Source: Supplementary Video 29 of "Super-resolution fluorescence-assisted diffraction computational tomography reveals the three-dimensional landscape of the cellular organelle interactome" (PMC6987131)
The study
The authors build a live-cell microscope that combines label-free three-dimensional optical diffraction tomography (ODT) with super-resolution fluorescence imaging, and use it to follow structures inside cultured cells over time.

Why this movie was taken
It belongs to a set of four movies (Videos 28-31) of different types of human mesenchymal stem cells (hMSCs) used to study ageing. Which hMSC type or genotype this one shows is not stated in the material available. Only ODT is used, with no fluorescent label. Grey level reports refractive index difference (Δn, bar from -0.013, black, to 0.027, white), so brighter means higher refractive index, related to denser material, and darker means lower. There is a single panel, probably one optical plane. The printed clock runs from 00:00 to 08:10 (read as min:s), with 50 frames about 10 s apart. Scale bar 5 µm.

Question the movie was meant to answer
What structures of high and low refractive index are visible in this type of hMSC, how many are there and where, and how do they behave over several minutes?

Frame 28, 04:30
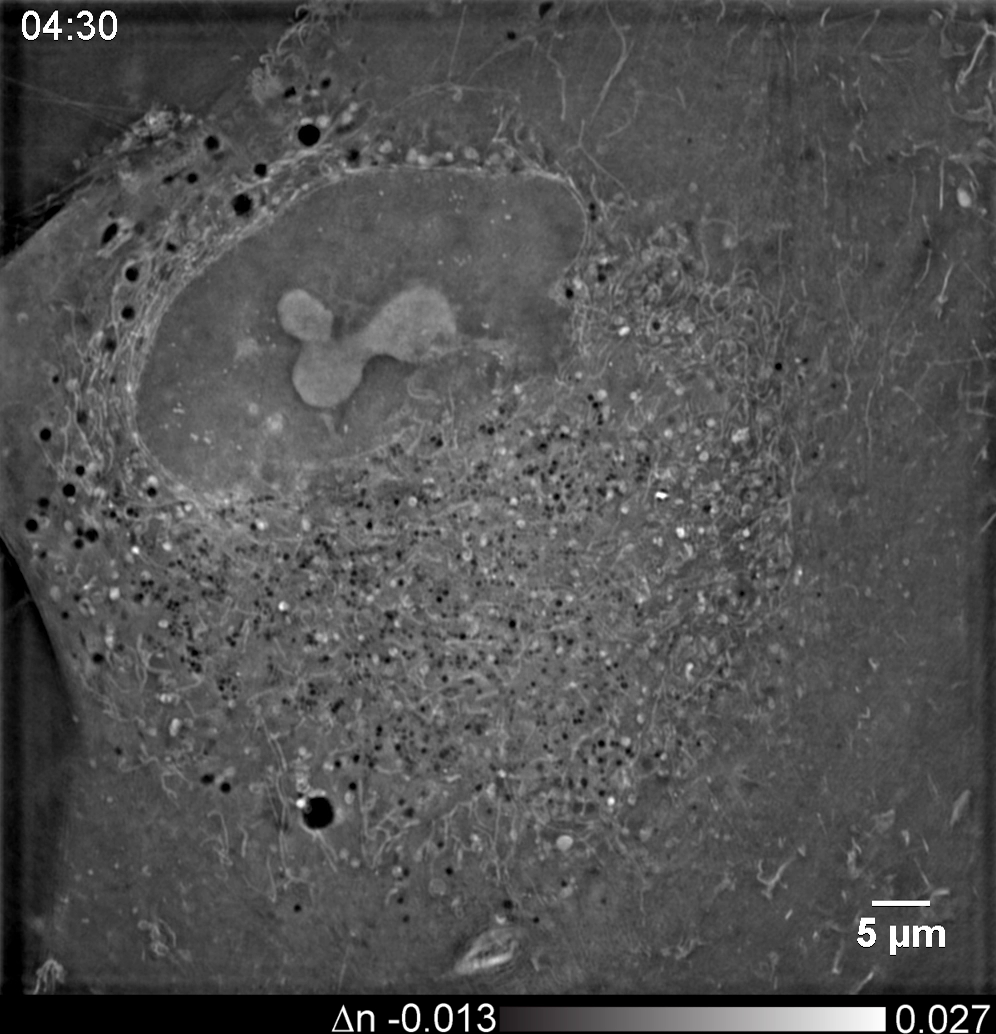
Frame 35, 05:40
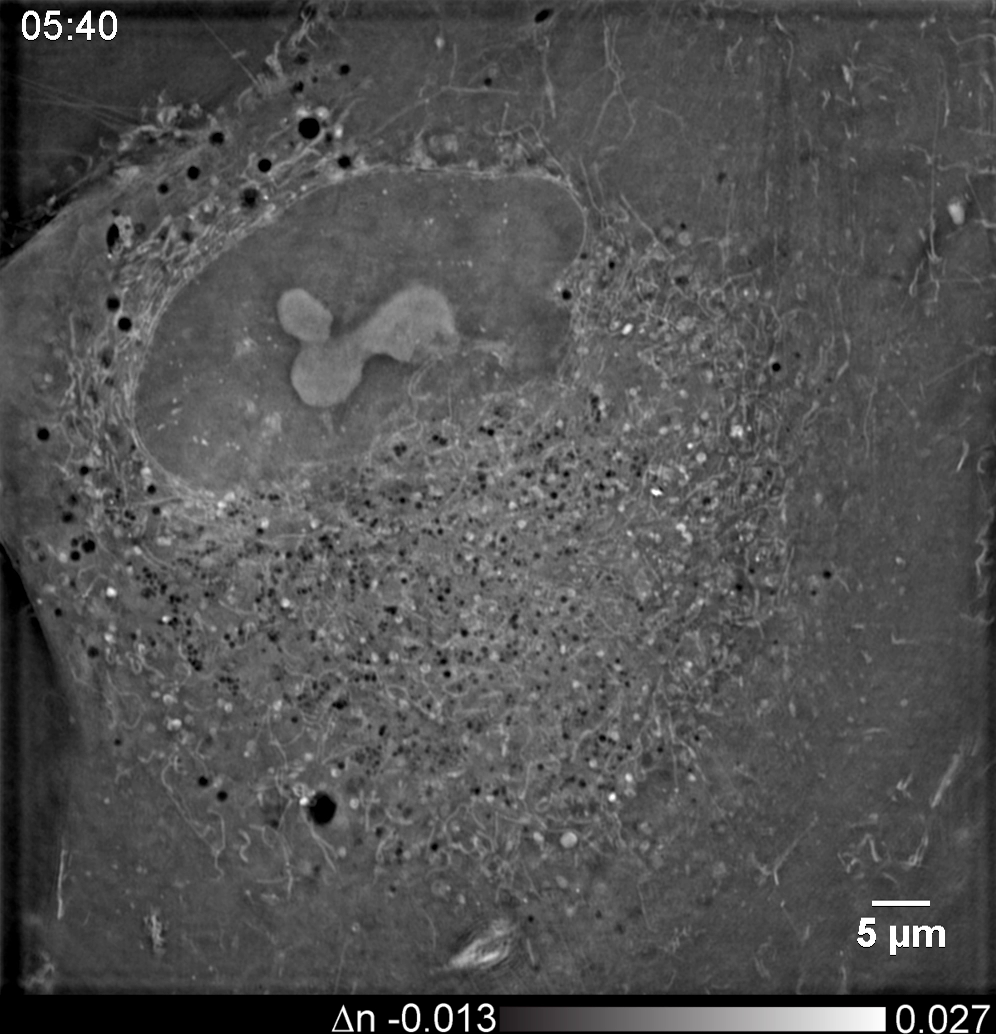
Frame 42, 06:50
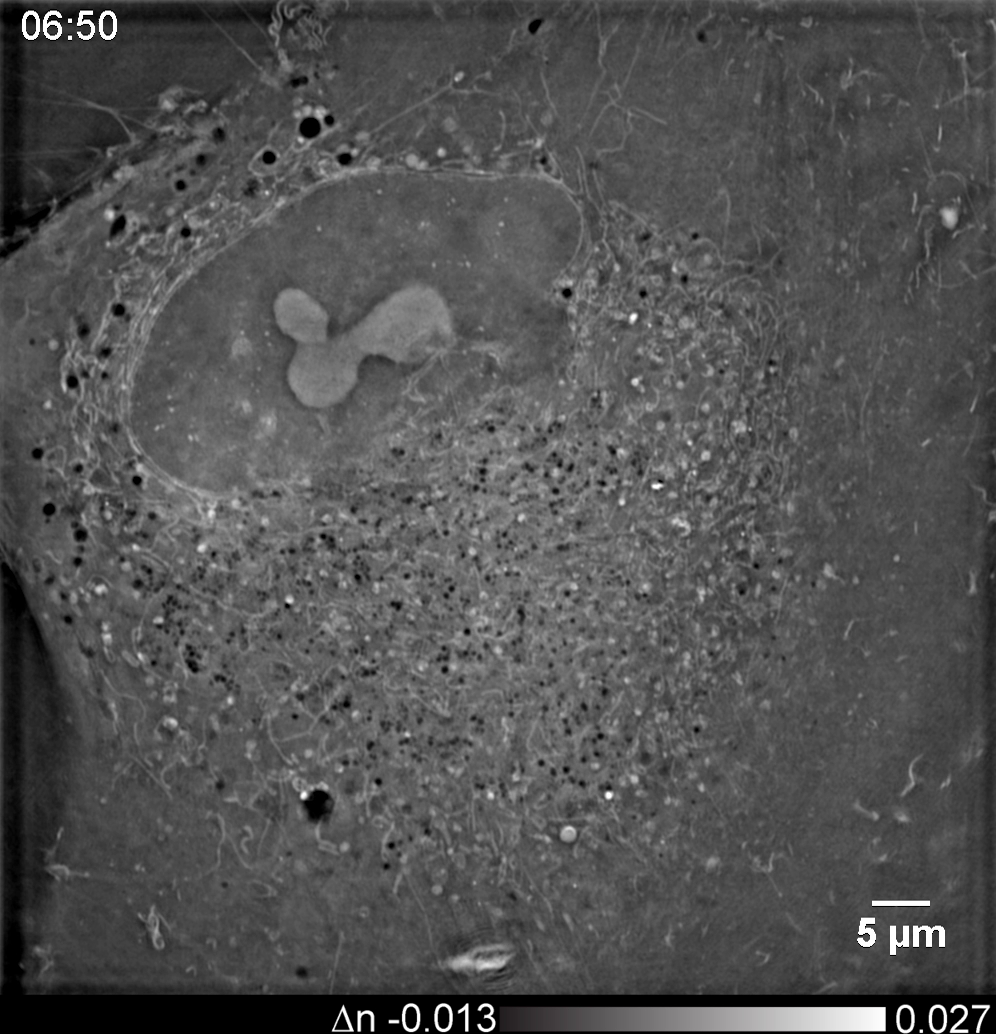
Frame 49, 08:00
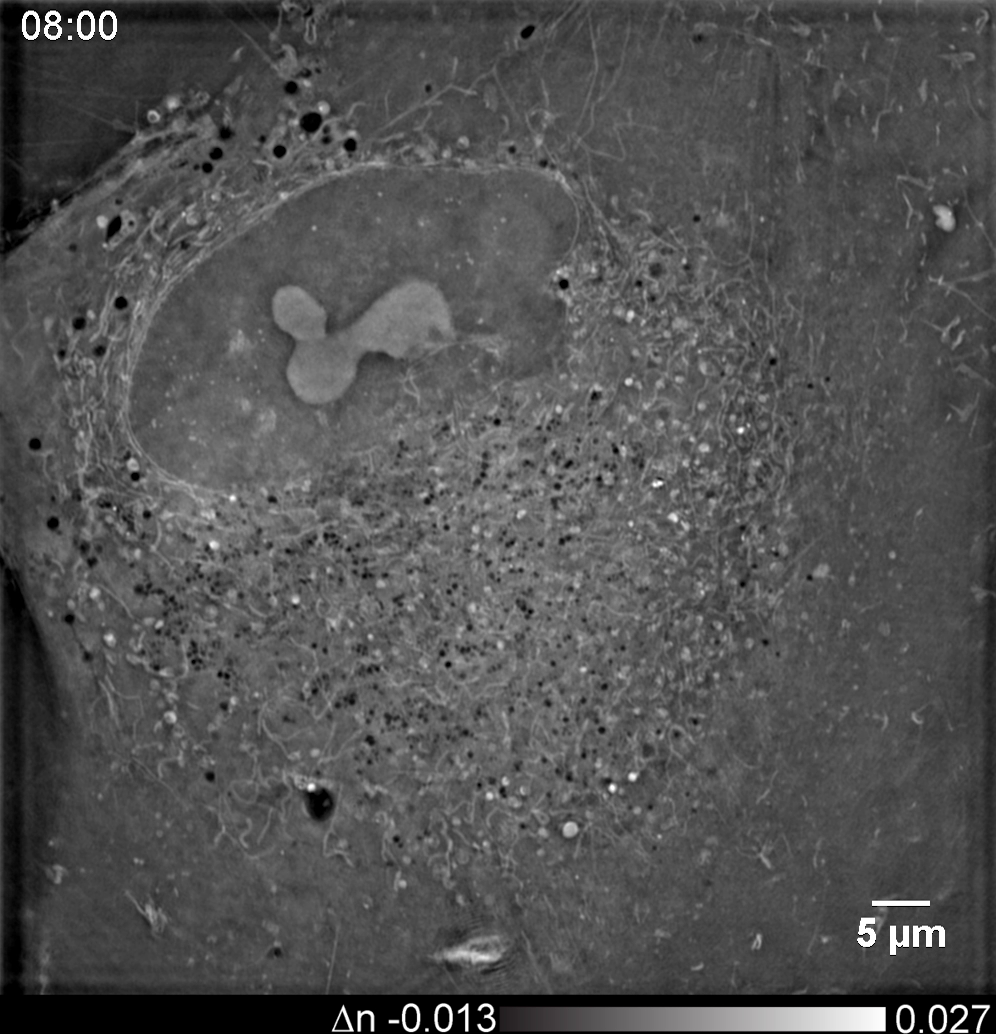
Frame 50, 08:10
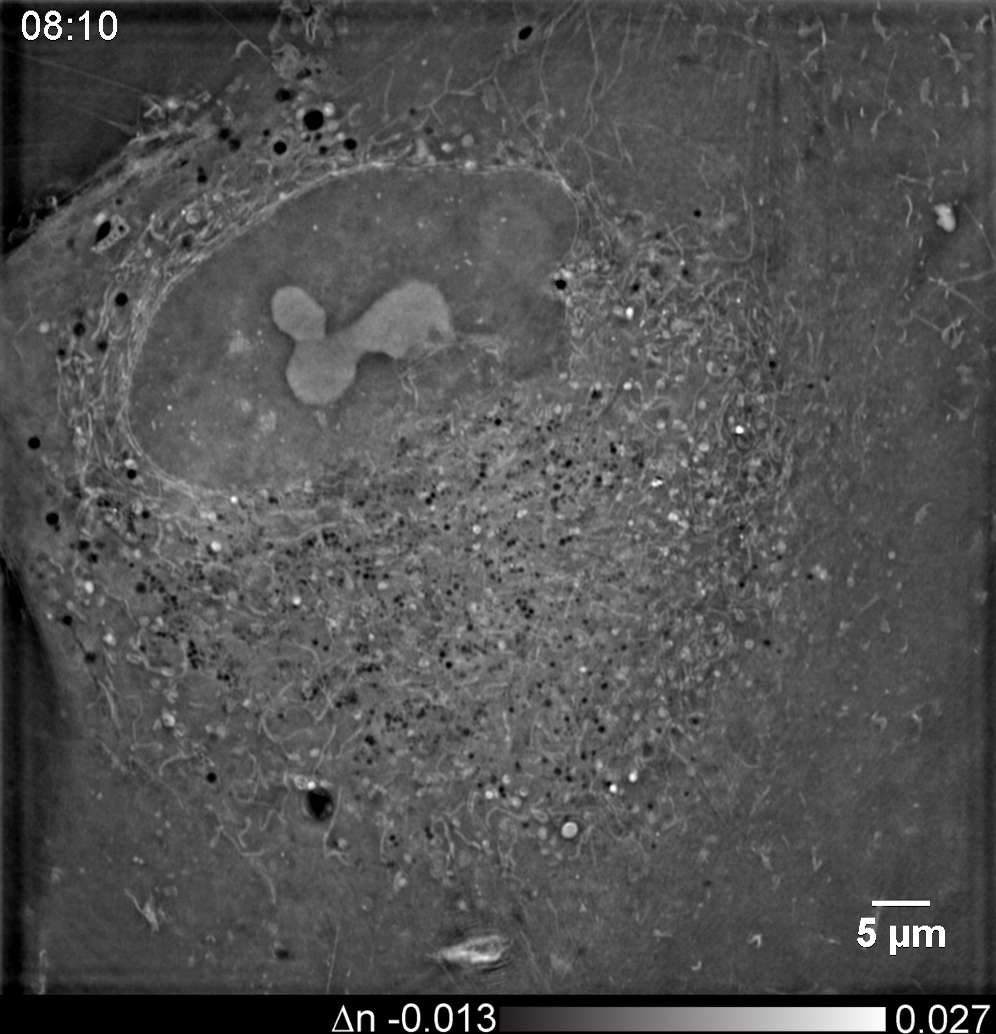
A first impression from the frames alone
Large vacuole loses its sphere, tapers toward an attached thread, then partly relaxes. This body is round and almost stationary for about six minutes, then flattens near 06:10, becomes a teardrop pointing at a contacting thread until about 07:20, and is a smoother oval by 07:50. Its dense rim granules stay mainly opposite the taper. A fluid-filled vacuole under membrane tension should be spherical, so a lasting taper needs a local force, an indenting neighbour or loss of tension by water efflux. The apparent fall in diameter (3.0 to 2.6 µm in the notes) would fit water loss, which would also make it easier to deform.

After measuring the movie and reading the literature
One watery vacuole blurs and changes outline
In one stem cell carrying a premature-ageing mutation, one of two large watery vacuoles loses its smooth round outline and points for a few frames at a fine thread; one image plane cannot tell whether it slackened or moved out of view, and a test for pulling by the thread came out negative.

What could not be tested comes first. This movie is one plane with a clipped grey scale and no label, so the vacuole's volume, its tension and the thread's identity are unknown. Two tests that could be run came out against the original story.

The cell is an LMNA G608G/+ mesenchymal stem cell; Fig. S15b shows the same cell. One of its two large watery vacuoles, about 3 um wide, does lose its neat outline late in the movie. Median aspect ratio rises from 1.08 to 1.23 and circularity falls from 0.94 to 0.89 by frames 37-46, while the other vacuole stays at 1.07 and 0.98.

The lasting taper is not borne out. Granules already dented the vacuole earlier. A fine forked thread meets its rim by frames 24-26 without tapering it. At frame 38 the body is flattened across the thread. A clear taper appears only near frames 43-45, and the bottom remains narrower after the thread has moved away. Tip and thread directions agree within 20 degrees in only 2 of 9 frames, no better than shuffled, although the automatic thread angle is crude.

Water loss during the taper is not shown either. Both vacuoles narrow gradually from the first frame, and the upper one stays round. After about frame 36 the lower vacuole shrinks, holds steady or grows depending on the grey threshold used. Its wall becomes less steep and its interior less dark, while a touching granule stays fairly sharp. This could be flattening, or the body leaving the plane and being overlapped; the method has a wide axial point spread.

A large vacuole need not be spherical. In Video 17 a vacuole attributed to pinocytosis has aspect ratios of 1.2-1.8 and forms a tip with no visible thread. It was newly formed and did not narrow, so it removes the premise rather than explaining this case. No taper toward a thread was seen in five other movies.

I slightly favour a soft or flattening vacuole dented by neighbours (about 45%) over an optical change of plane with overlap (about 40%); pulling by the thread is about 8%. Slackening macropinosomes are well described (PMC7820182, PMC9203271), as are deformations and tubules on them (PMC8325962), but that link is inference. The source paper plots only vacuole density for these cells, and I found no discussion of large-vacuole shape. What remains new is one unlabelled example. Full tomograms with ER, mitochondrial and vacuole-membrane labels would decide.

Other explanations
(a) Optical: a nearly round body moves out of the plane and is overlapped by granules or a second body (about 40%). For: wall steepness and interior darkness fall locally from about frame 25, late size depends on threshold, a lump appears inside the outline, and the method has a wide axial point spread. Against: an off-centre cut of a sphere is still circular, so overlap is also needed; the touching granule stays sharp.
(b) The thread pulls the tip (about 8%). For: tip and thread meet by eye in frames 44-45, and the tip is blunter after the thread shifts. Against: tip and thread directions agree within 20 degrees in 2 of 9 frames (37-45), no better than shuffled (35 vs 35 degrees, p 0.64); over frames 26-50, 5 of 25 (p 0.054). The automatic thread angle is poor in several frames (for example 33-36, 38, 45), so this test is weak. Also flattening across the thread, contact without taper, narrow bottom after separation, and a bent thread.
(c) The thread is a tubule drawn out of the vacuole (about 4%). Tubules on macropinosomes are known; but the thread is bright, about 0.30-0.34 um wide in frames 36-45, forked and looped, and lasts apart from the body. Identity untested.
(d) Slow-volume smear could distort single frames such as 38, not frames 43-50 together (about 3%).
(e) Narrowing common to both vacuoles: osmotic drift or focus drift; not separable.

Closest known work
Nearest: PMC7820182 (opened at passages), review: solute and water efflux lowers macropinosome membrane tension, giving crenation and tubulation. Same: a large fluid vacuole with an irregular outline. Differs: labelled macropinosomes; efflux and tension are not shown here. Left as new: only one unlabelled example in an LMNA-mutant stem cell.
PMC6987131 (source, opened): same bodies and contacts; Video 17 shows a non-spherical one; shape not analysed.
PMC9203271 (opened at passages): macropinosome shrinkage by ion efflux in macrophages, volumes computed assuming spheres.
PMC8325962 (opened at passages): deformations and tubules on macropinosomes in RPE-1 cells with JIP4; protein-labelled outgoing tubules.
PMC11599563 (opened at passages): watery low-index vacuoles after hypotonicity; no comparable live deformation in passages read.
PMC11245118 (abstract only): ER-anchored actin alters organelle size, shape and motility; possible mechanism only.

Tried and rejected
Measurements against my reading: late narrowing vanishes or reverses at threshold 75; the upper vacuole narrows without deforming; Video 17's vacuole is non-spherical without narrowing (82 to 94 px); Video 31's large grey body elongates (1.15 to 1.59) while widening (37.4 to 39.5 px), with a paler interior, and may be another structure. Video 30's patch is ragged and unlikely to be a vacuole.
Against pulling: direction test.
Against simple whole-field defocus: perinuclear texture falls about 10% and the nuclear region does not, though texture around the body falls about 35%; granule stays fairly sharp.
Unusable: nucleolar area (unstable); mid-size bodies as size controls (only two tracked, ratios 0.93 and 0.75); first crops and coordinates missed targets. Upper-vacuole means after frame 36 were spoiled by outlying fits, so medians are used. An earlier draft said Video 17's aspect was 1.5-1.8; the full range for frames 57-107 is 1.17-1.83.

